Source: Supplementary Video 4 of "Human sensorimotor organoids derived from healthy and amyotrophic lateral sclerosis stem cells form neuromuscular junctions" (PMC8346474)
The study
The authors differentiate human induced pluripotent stem cells, from healthy controls and people with amyotrophic lateral sclerosis (ALS), into adherent organoid cultures intended to contain motor neurons and skeletal muscle, and test how nerve and muscle function together.

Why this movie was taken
It illustrates how tissue movement is measured in fields of skeletal muscle, a method used in the drug tests at 8–9 weeks of culture. Those cultures were imaged without a fluorescent marker, by phase contrast at 37 °C and 5% CO2. Videos were band-pass filtered, then processed with an optic flow plugin (Gaussian Window MSE) in Fiji, which estimates pixel movement between frames. Two panels: left, greyscale image of the culture; right, most likely the computed flow map (not labelled), where black means no movement detected and brighter signal means larger displacement. The cell line is not stated, and no drug or stimulation is mentioned for this movie. Frame interval and scale are not given.

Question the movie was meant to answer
Does the tissue in this field move, and if so when, where and how much, and does the flow map follow what is seen in the image?

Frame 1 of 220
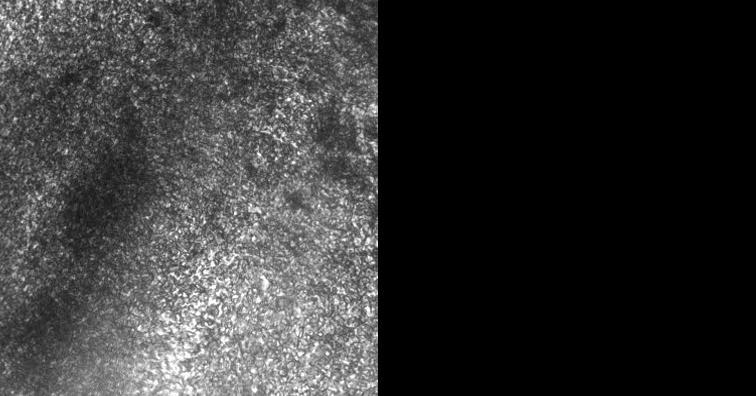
The culture is a thick adherent sheet grown from human iPSCs, meant to hold motor neurons and skeletal muscle fibres in one tissue. In such systems a motor axon fires and releases acetylcholine at the neuromuscular junction, the fibre depolarises, its sarcoplasmic reticulum releases calcium, and actin and myosin shorten it. The fibre then relaxes as calcium is pumped back. Fibres coupled through matrix and neighbouring cells tug the surrounding tissue with them, so local displacement can stand in for contraction. Cultured myotubes can also twitch spontaneously without nerve input, so movement alone will not say who gave the command. No drug or stimulus is mentioned here, so any contraction would presumably be the tissue's own activity.

At this moment the tissue's mechanical state is unknown. The cells are packed and probably several layers deep: phase contrast gives a dense granular texture, with darker bands that are probably thicker or more light-scattering tissue. Individual myotubes, striations and axons cannot be made out, so I cannot say which cells are muscle. The presumed flow map is entirely black, but a first frame has no predecessor to be compared with, so this blank is a starting point rather than proof that the muscle is at rest.

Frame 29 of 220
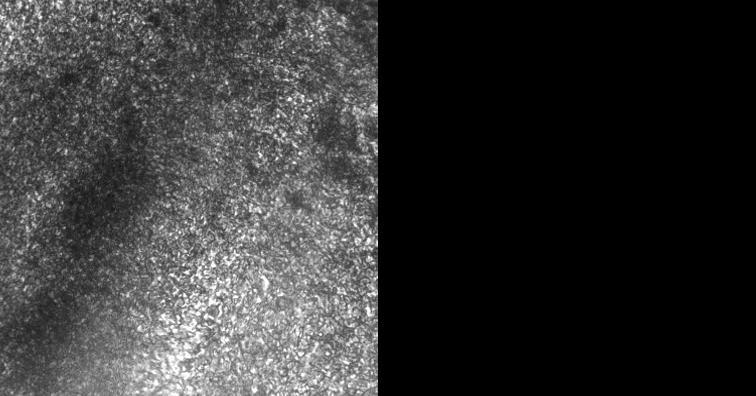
The tissue is settling toward rest rather than perfectly still. The lower part of the dark, probably thicker band and the tissue diagonally across the field slide slowly apart, by a little under 1% of the distance between them. The movement slows until it is almost over by now. The tissue midway between them shifts much less. Two ends moving in opposite directions do not fit simple drift of the culture, so this looks like elastic matrix pulling muscle back to length, perhaps after a contraction that ended before the movie began. The contraction itself was not recorded, so that is a guess.

The flow map stays black in every frame, because the creep is too slow per frame to reach its detection limit. Black here therefore means no fast movement. No twitch occurs in the interval, so any muscle fibres are probably relaxed, with calcium low and tropomyosin blocking myosin from actin. Stillness does not show that the motor neurons are silent: they could be firing without bringing these fibres to threshold, or have no working junctions here. Steady tension would also be invisible.

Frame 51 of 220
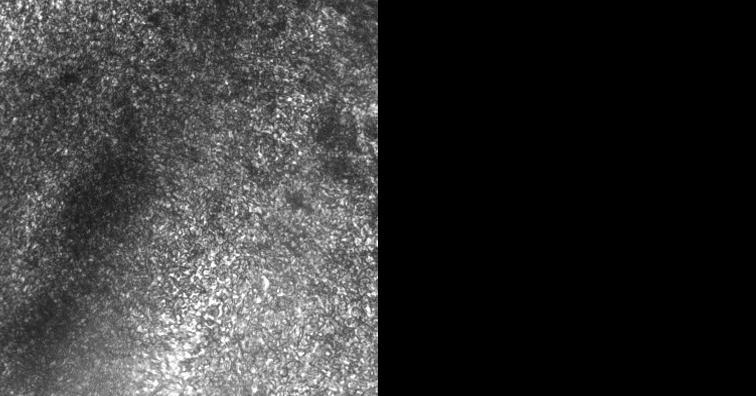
The tissue stays at rest: cells, bright granules and darker bands keep their positions relative to one another, and the flow map is black at every moment I could check. The sheet has also not crept or sagged, so no sustained shortening or gradual release of tension is apparent since the earlier baseline.

The longer quiet argues against continuous, large-amplitude twitching here, though a very brief twitch between the frames examined would be missed. If contractile fibres are present, they are probably polarised, with calcium held in the sarcoplasmic reticulum, awaiting either motor neuron input or their own spontaneous depolarisation. Immature fibres, too little force to move the surrounding tissue, or a field with little muscle would look the same. Image and map agree on stillness, but until something moves, that agreement does not show that the map can detect a contraction.

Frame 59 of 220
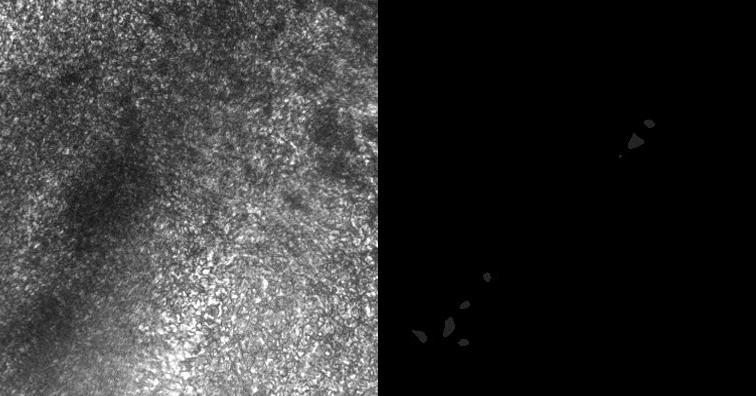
The tissue contracts and has already begun to relax. After the long quiet, two large regions on either side of a nearly still zone start moving within one frame, and landmarks show both moving inward. The inward speed is highest at once, falls over two more frames, and pauses; a last, patchy inward step follows, part of which may be the compressed image catching up. At peak the regions lie about 5% closer together. Then a broad pulse covers the same two regions again, this time outward, and fades to traces. About half of the shortening remains now.

This fast onset fits near-synchronous calcium release and cross-bridge cycling in many fibres. Inward displacement falls smoothly to zero at the still zone, as expected if fibres spanning it pull both ends toward one middle; two independent groups should each draw tissue toward a centre of their own. The outward pulse is most likely elastic recoil as calcium is pumped back and cross-bridges detach. Brightness in the map carries no direction, so only the landmarks separate the two phases.

Motor neuron input could synchronise the fibres, but spontaneous muscle activity remains possible.

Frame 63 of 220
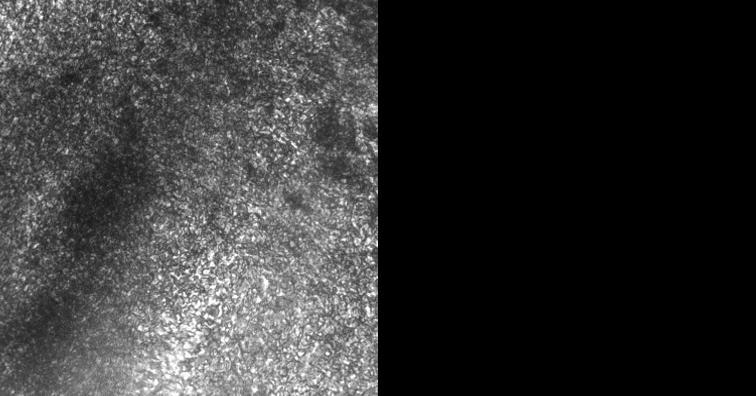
The tissue keeps relaxing. The same two regions on either side of the still zone go on moving apart: the outward motion speeds up again for one frame after its near-pause, shrinks to patches, and drops below what the flow map detects by the current frame. All of this motion is outward, so it continues the recoil and is not a second twitch. The near-pause probably reflects uneven frame timing or fibres relaxing at slightly different times.

As calcium is pumped back into the sarcoplasmic reticulum and cross-bridges detach, stretched matrix would pull the fibres out again. The return decelerates as it goes, as expected when the elastic tension driving it runs down. About a quarter of the shortening is still present now, so the black map marks slow movement rather than a tissue back at rest length.

The repeated layout suggests one mechanically linked unit, probably the same fibres or fibres pulling on shared matrix. The recoil does not show whether a motor neuron or the muscle itself set off the contraction.

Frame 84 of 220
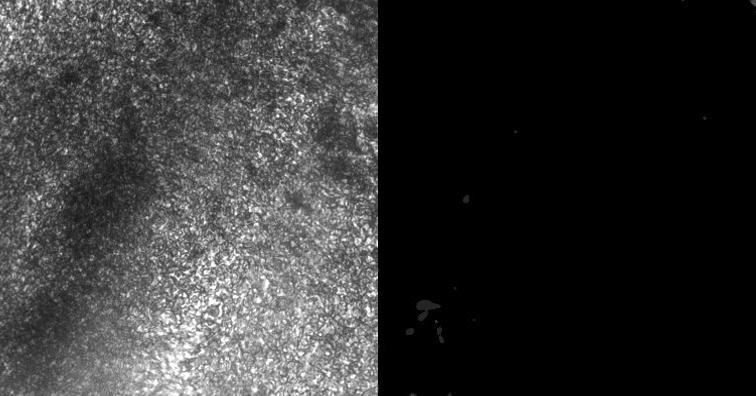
The tissue finishes its recoil slowly. The two regions creep apart throughout this interval, ever more slowly, so that the remaining shortening falls from about a quarter to roughly a twentieth of its peak. The flow map is black almost throughout because the creep per frame is below its limit. A fast phase followed by a long tail is what viscous, stretched matrix and neighbouring cells would give. Slow calcium removal, with a few cross-bridges still attached, could add to it.

Faint, scattered flow now appears, mostly over the lower part of the dark, probably thicker band. The image grain changes abruptly in the same frame, and landmarks make only a tiny outward step. The flow is therefore most likely an image-compression refresh that shows a little accumulated recoil at once. It is not shortening, because that would bring the regions closer together. The fibres are probably close to relaxed, with most of their calcium back in store.

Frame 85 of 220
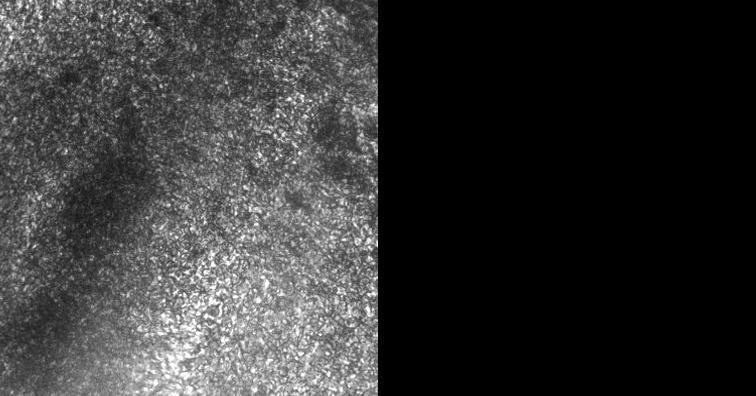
The tissue is still again: the faint flow over the lower part of the dark band has gone by the very next frame, the flow map is black throughout, and the cells and bands hold their positions. The signal neither grew nor spread, so it did not become a contraction like the earlier paired pulses, which moved two broad regions at once.

This makes noise the likelier explanation, since the cells in that thick band offer little contrast for the flow estimate to follow. A very weak twitch of a few fibres remains possible. It should be followed by a return movement as the fibres relax, but a slow or small recoil could stay below detection, and one frame is too short to rule out a later one. Most fibres here, if present, are probably still at rest with calcium stored. Nothing in this step tells us whether motor neurons are firing.

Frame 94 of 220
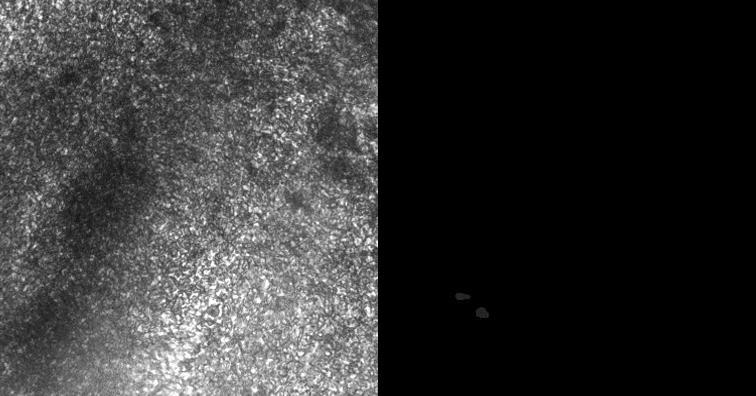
The tissue is quiet for most of this interval, with only a trace of slow lengthening left from the earlier recoil, and then begins to shorten. Two small, faint spots of flow appear now beside the lower part of the dark, probably thicker band. In the same frame both of the regions that moved before shift slightly inward, toward the still zone between them. The shift is very small, about one-twentieth of the previous contraction, but roughly twelve times the usual jitter between quiet frames.

This is most likely the foot of a new contraction: calcium has just been released in some fibres and the first cross-bridges are pulling. The map catches only two spots because most of the movement is still under its limit. The previous faint signal differed, coming with a change in image grain and a slight outward step. A weak twitch that goes no further would look the same at this moment. Nothing here shows whether a motor neuron or the fibre itself gave the command.

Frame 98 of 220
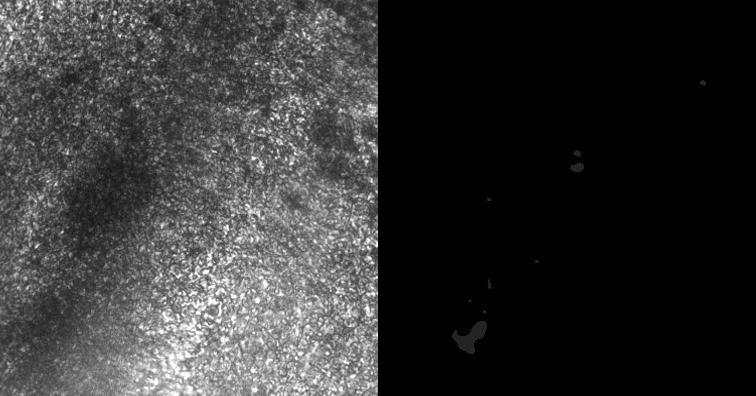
The tissue contracts again. The two regions that moved before draw together over two frames of nearly equal speed, again around a narrow, nearly still zone, and both steps are inward. The regions end about 4% closer together, somewhat less than in the first contraction. This slight inward creep had begun one frame before the broad motion, so the faint spots there marked its foot. The repeated layout supports the same mechanically linked fibres shortening when calcium release lets myosin pull on actin.

Motion then stops abruptly while the landmarks stay displaced, so the fibres are held short now, with calcium presumably still high enough to keep cross-bridges cycling. The blank frame within this hold could also be partly a timing irregularity. The faint patches now come with at most a slight further inward shift, so relaxation has not yet visibly begun. A hold of this kind would follow a short burst of action potentials, or a slow calcium transient in immature fibres. Whether motor neurons triggered it remains unresolved.

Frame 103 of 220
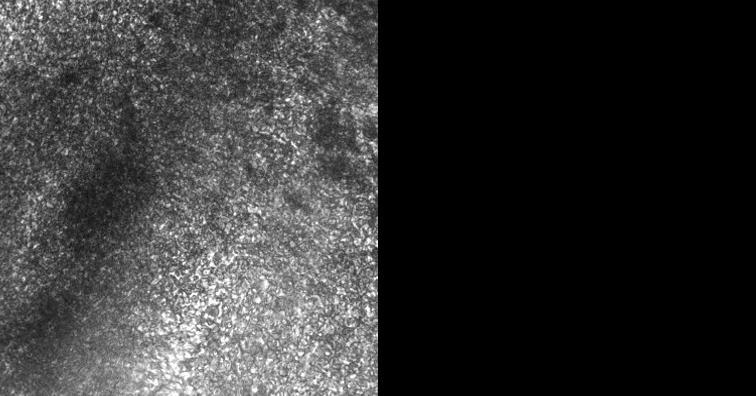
The tissue relaxes. The same two regions move apart again around the nearly still zone, fastest in the first frame and more slowly in each of the next two, with a weak, patchy step before the map goes blank. Landmarks confirm that all of this movement is outward, so it is recoil and not a second contraction. The tapering fits calcium being pumped back into the sarcoplasmic reticulum and cross-bridges detaching while stretched matrix pulls the fibres out.

The regions also moved slightly outward in the blank frame between the moving ones, so that gap was slower motion below the map's limit, perhaps from uneven frame timing, and not a true pause. About a third of the shortening remains now even though the map is black, much as it did when the first recoil dropped out of detection.

A repeating cycle of shortening, brief hold and slower release now describes both episodes. It does not reveal whether motor neurons or the muscle itself sets its timing.

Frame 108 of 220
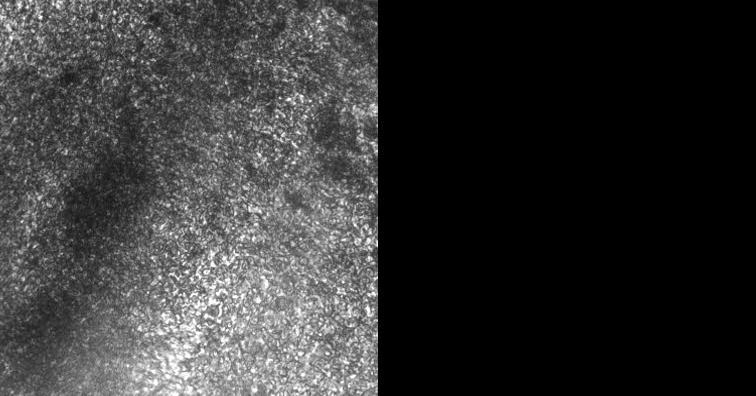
The tissue is still lengthening after its second contraction. The two regions creep apart too slowly for the flow map to register in most frames, and the remaining shortening falls from nearly a third to about one-seventh of its peak. This is the slow tail of recoil: most cross-bridges have presumably detached, and viscous matrix and neighbouring cells limit how fast the fibres return to length. No further contraction follows.

A few faint specks of flow appear just before the current frame, mostly around the lower end of the dark, probably thicker band, with one far across the field, and are gone one frame later. The image grain changes abruptly as they appear, and the landmarks step slightly outward at that moment. They therefore probably show residual recoil displayed in one jump by a compression refresh. The spots that preceded the second contraction differed in coming with an inward step. Outward specks like these do not signal weak shortening.

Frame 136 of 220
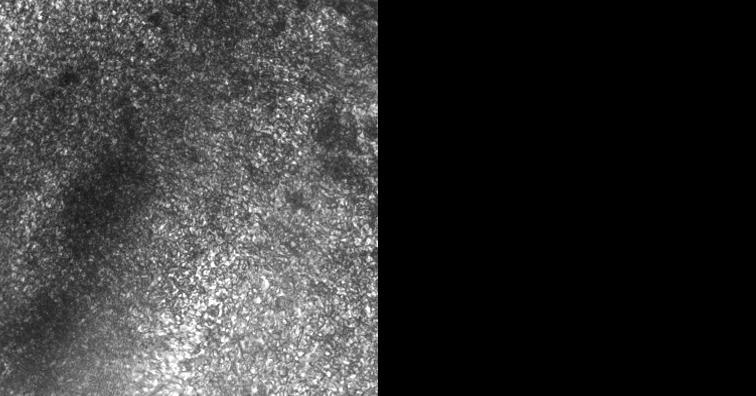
The tissue completes its recoil and comes to rest. The two regions creep apart for about the first half of this interval, until the last tenth or so of the shortening has gone, and then keep their spacing. The flow map stays black in every frame, since this movement is far below its limit, and no contraction occurs. The fibres are most likely back at resting length, with calcium stored and few cross-bridges attached, although a small steady tension would look the same.

The return from the second contraction thus takes several times longer than the shortening and hold together. Passive tissue mechanics probably set this slow tail, with the stretched matrix relaxing after the fibres themselves have let go.

Whatever triggers these fibres acts in brief episodes separated by long rests. The first two contractions began about 43 frames apart, so a regular rhythm would bring another soon, but a single interval cannot establish one. In other work, cultured rodent spinal networks fire in spontaneous bursts (PMC7198714), which could pace muscle this way; intermittent spontaneous depolarisation of the fibres would look the same.

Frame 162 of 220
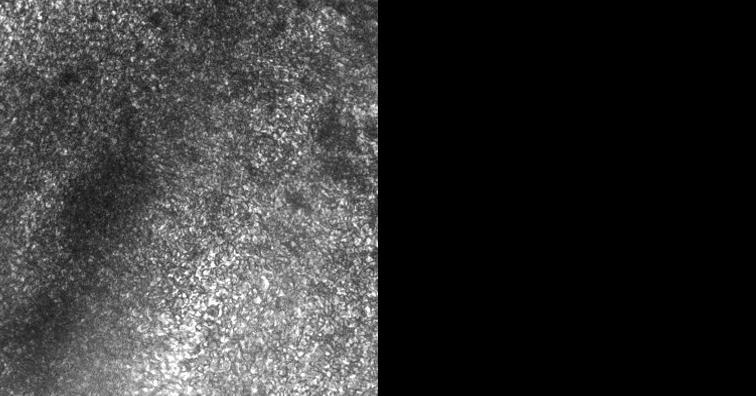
The tissue stays at rest: cells and darker bands keep their spacing, and the flow map is black at each moment I could check. Any active fibres are probably relaxed, with calcium held in the sarcoplasmic reticulum.

The rest since the second shortening now exceeds the interval between the first two, and a regular rhythm would probably have produced another contraction by now. None is visible, which weakens the idea of a fixed pacemaker and favours irregular triggering. A shorten-and-release pair would have to fit its moving frames between the moments examined, and its held phase would shift landmarks only slightly, so a missed one is unlikely but possible.

Irregular bursts from a motor neuron network would give such variable gaps, as would fibres that only occasionally drift to threshold. Fatigue seems a poor explanation after so few contractions. Stillness cannot separate a silent nerve from one whose signal fails to reach the muscle.

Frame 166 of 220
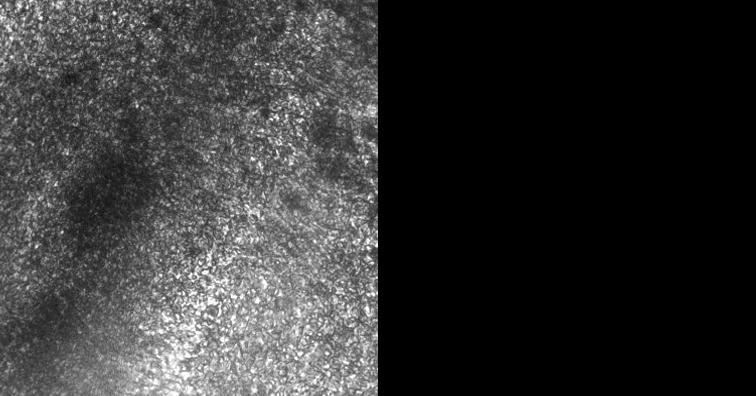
The tissue contracts for a third time, about as strongly as in the first contraction and more than in the second: the two regions end about 5% closer together. The same regions start moving together, and the motion speeds up and spreads over three frames into surrounding tissue, around a narrow zone that moves little. The first contraction reached its top speed at once; this one gathers speed. Landmarks show the direction clearly, with the dark band shifted toward the opposite region and features there shifted back toward it. This supports fibres shortening toward a shared middle, while tissue farther out is dragged along by smaller amounts and so is probably stretched.

The build-up suggests that fibres were recruited over several frames, or that closely spaced action potentials kept calcium high so that force summed. The current blank flow is a brief hold at short length, or partly a timing irregularity, because the landmarks remain fully displaced.

The longer gap before this contraction strengthens the case for irregular triggering. A motor neuron burst would fit, but spontaneous muscle activity still could too.

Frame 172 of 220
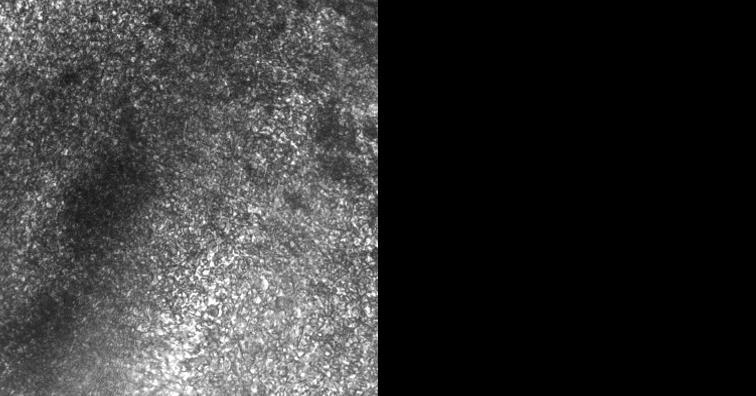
The tissue relaxes after its third contraction. The same two regions move apart around the nearly still zone: weakly at first, then broadly, then in a smaller second wave that fades until the map is black. Every step is outward, so the near-pause between the two strong steps is not a renewed contraction. Fibres relaxing at different times, or uneven frame timing, would explain it. The fibres lengthen as calcium is pumped back and cross-bridges detach, with stored elastic tension in the stretched matrix pulling them out.

About a quarter of the shortening remains now although the map shows nothing. In all three cycles the recoil has dropped out of the map's reach with a quarter to a third of it still to go. The return has therefore already taken about six frames and is unfinished, against three for the shortening. This asymmetry fits relaxation being limited by calcium removal, cross-bridge detachment and viscous tissue. Relaxation looks similar whichever cell triggered the contraction.

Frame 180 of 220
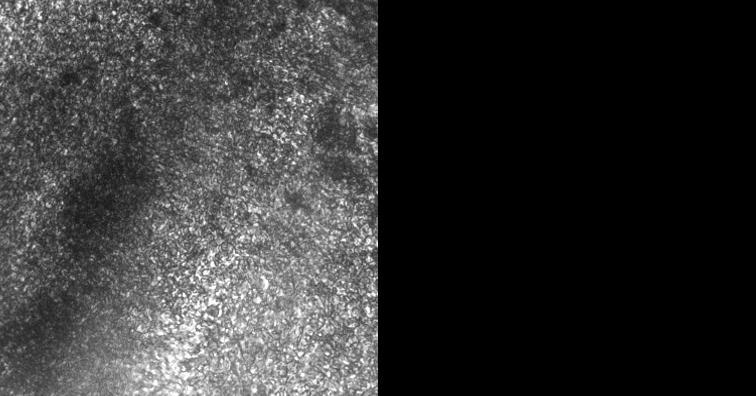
The tissue continues its slow recoil after the third contraction. The two regions creep apart across the whole interval, and the remaining shortening falls from about a quarter to roughly a tenth of its peak, too slowly for the flow map to show in most frames. The fast part of relaxation is over; what is left is probably viscous matrix and neighbouring cells returning to length around fibres that have mostly let go. No further contraction follows.

A few faint specks of flow appear around the lower end of the dark, probably thicker band, with traces at the far edge of the field, and vanish one frame later. The image grain changes abruptly in the same frame and landmarks step slightly outward, as they did with the specks after the second recoil. The specks are therefore best read as accumulated recoil shown in one jump by a compression refresh, and not as twitching. The large third contraction has not been followed by an immediate repeat, which fits brief, self-limited episodes whatever triggers them.

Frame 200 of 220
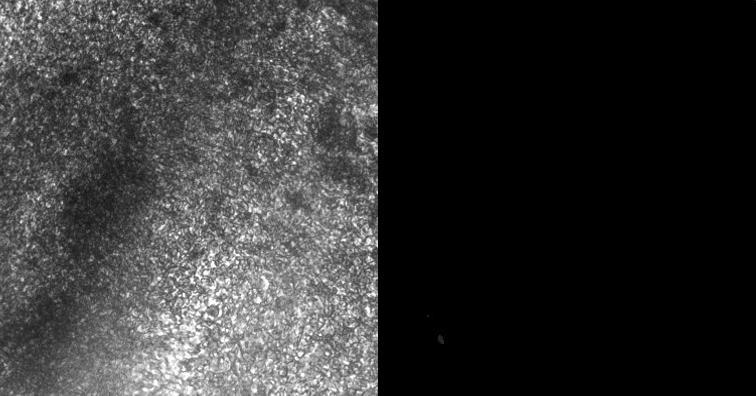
The tissue approaches rest. The two regions still creep apart very slowly, and the remaining shortening from the third contraction falls from about a tenth of its peak to a few per cent. The flow map is black until now because this movement is far below its limit. The fibres are probably relaxed with their calcium stored, while stretched matrix completes the last of its recoil. The time since the third contraction began is still shorter than either earlier interval, so it adds little about what sets the timing.

Two faint spots of flow now appear near the lower end of the dark, probably thicker band. Spots also marked the foot of the second contraction, but there both regions stepped inward. Here the image grain changes abruptly and the landmarks shift by a trace outward, so a compression refresh is the better explanation than early shortening of a few fibres.

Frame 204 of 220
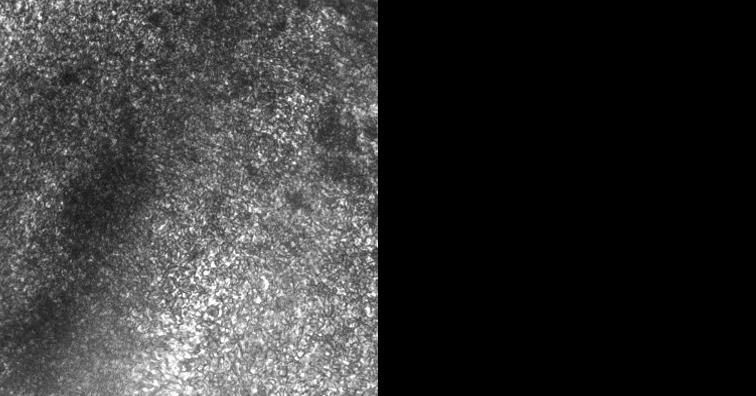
The tissue is at rest, and the two faint spots near the lower end of the dark band are gone one frame later. The flow map then stays black in every frame, and the tissue on either side of the usual still zone keeps its spacing, with the third recoil now practically complete. When spots marked the foot of the second contraction, broad movement followed in the very next frame; nothing of the kind has followed here.

That supports reading the latest spots as false flow from a change in the image, although a few fibres twitching too weakly to pull their neighbours would leave no trace either. The fibres are probably relaxed, with calcium stored. The rest since the third contraction began is about as long as the first interval and shorter than the second, so no contraction is overdue.

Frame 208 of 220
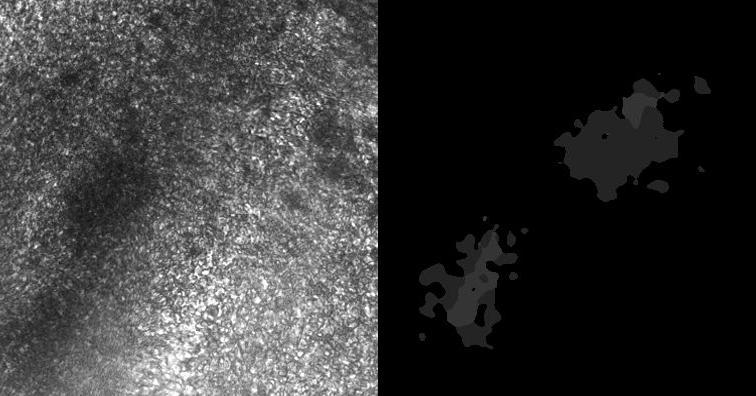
The tissue contracts a fourth time and starts to relax. The same two regions draw together from one frame to the next, stay almost as fast for a second frame, and all but stop with a last slight inward step. They end about 4% closer together, much as in the second contraction and less than in the first and third. The shortening again converges on the nearly still zone, so the same fibres are probably recruited each time. The weak motion now, confined to the cores of the two regions, is outward: calcium is presumably already falling and cross-bridges detaching, so recoil has begun.

Several blank, still frames separate this contraction from the two faint spots near the dark band, so they were probably unrelated to its start.

The wait since the third contraction began, about 42 frames, resembles the first interval of about 43 and is well short of the second, about 68. That favours irregular triggering, whether by motor neuron bursts or by the muscle itself.

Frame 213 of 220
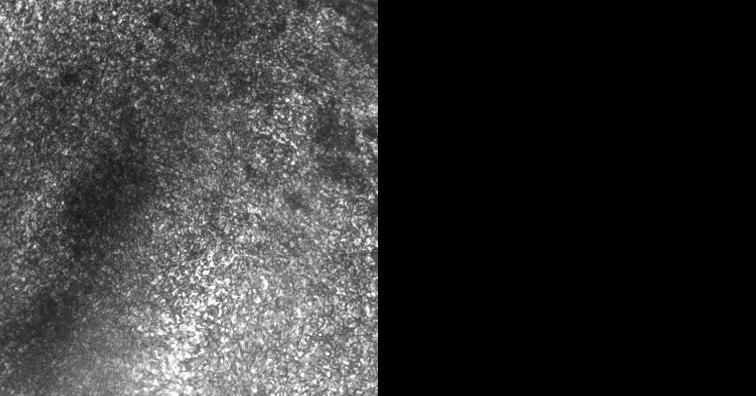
The tissue relaxes after its fourth contraction. The same two regions move apart around the nearly still zone: the weak outward motion broadens at once, tapers over two frames, revives for one and then drops out of the flow map. Every step is outward, including the late revival, which therefore reflects fibres relaxing at different times or uneven frame timing and not a renewed contraction. The landmarks have lengthened by about two-thirds of the shortening, so roughly a third still remains at this black frame.

The return has taken about six frames so far and is unfinished, against roughly two for the main shortening, the same asymmetry as in the earlier cycles. Calcium removal, cross-bridge detachment and viscous tissue probably set this slower pace, with stretched matrix supplying the recoil. Four similar cycles point to the same fibres acting each time, but still not to what triggers them, nerve or muscle.

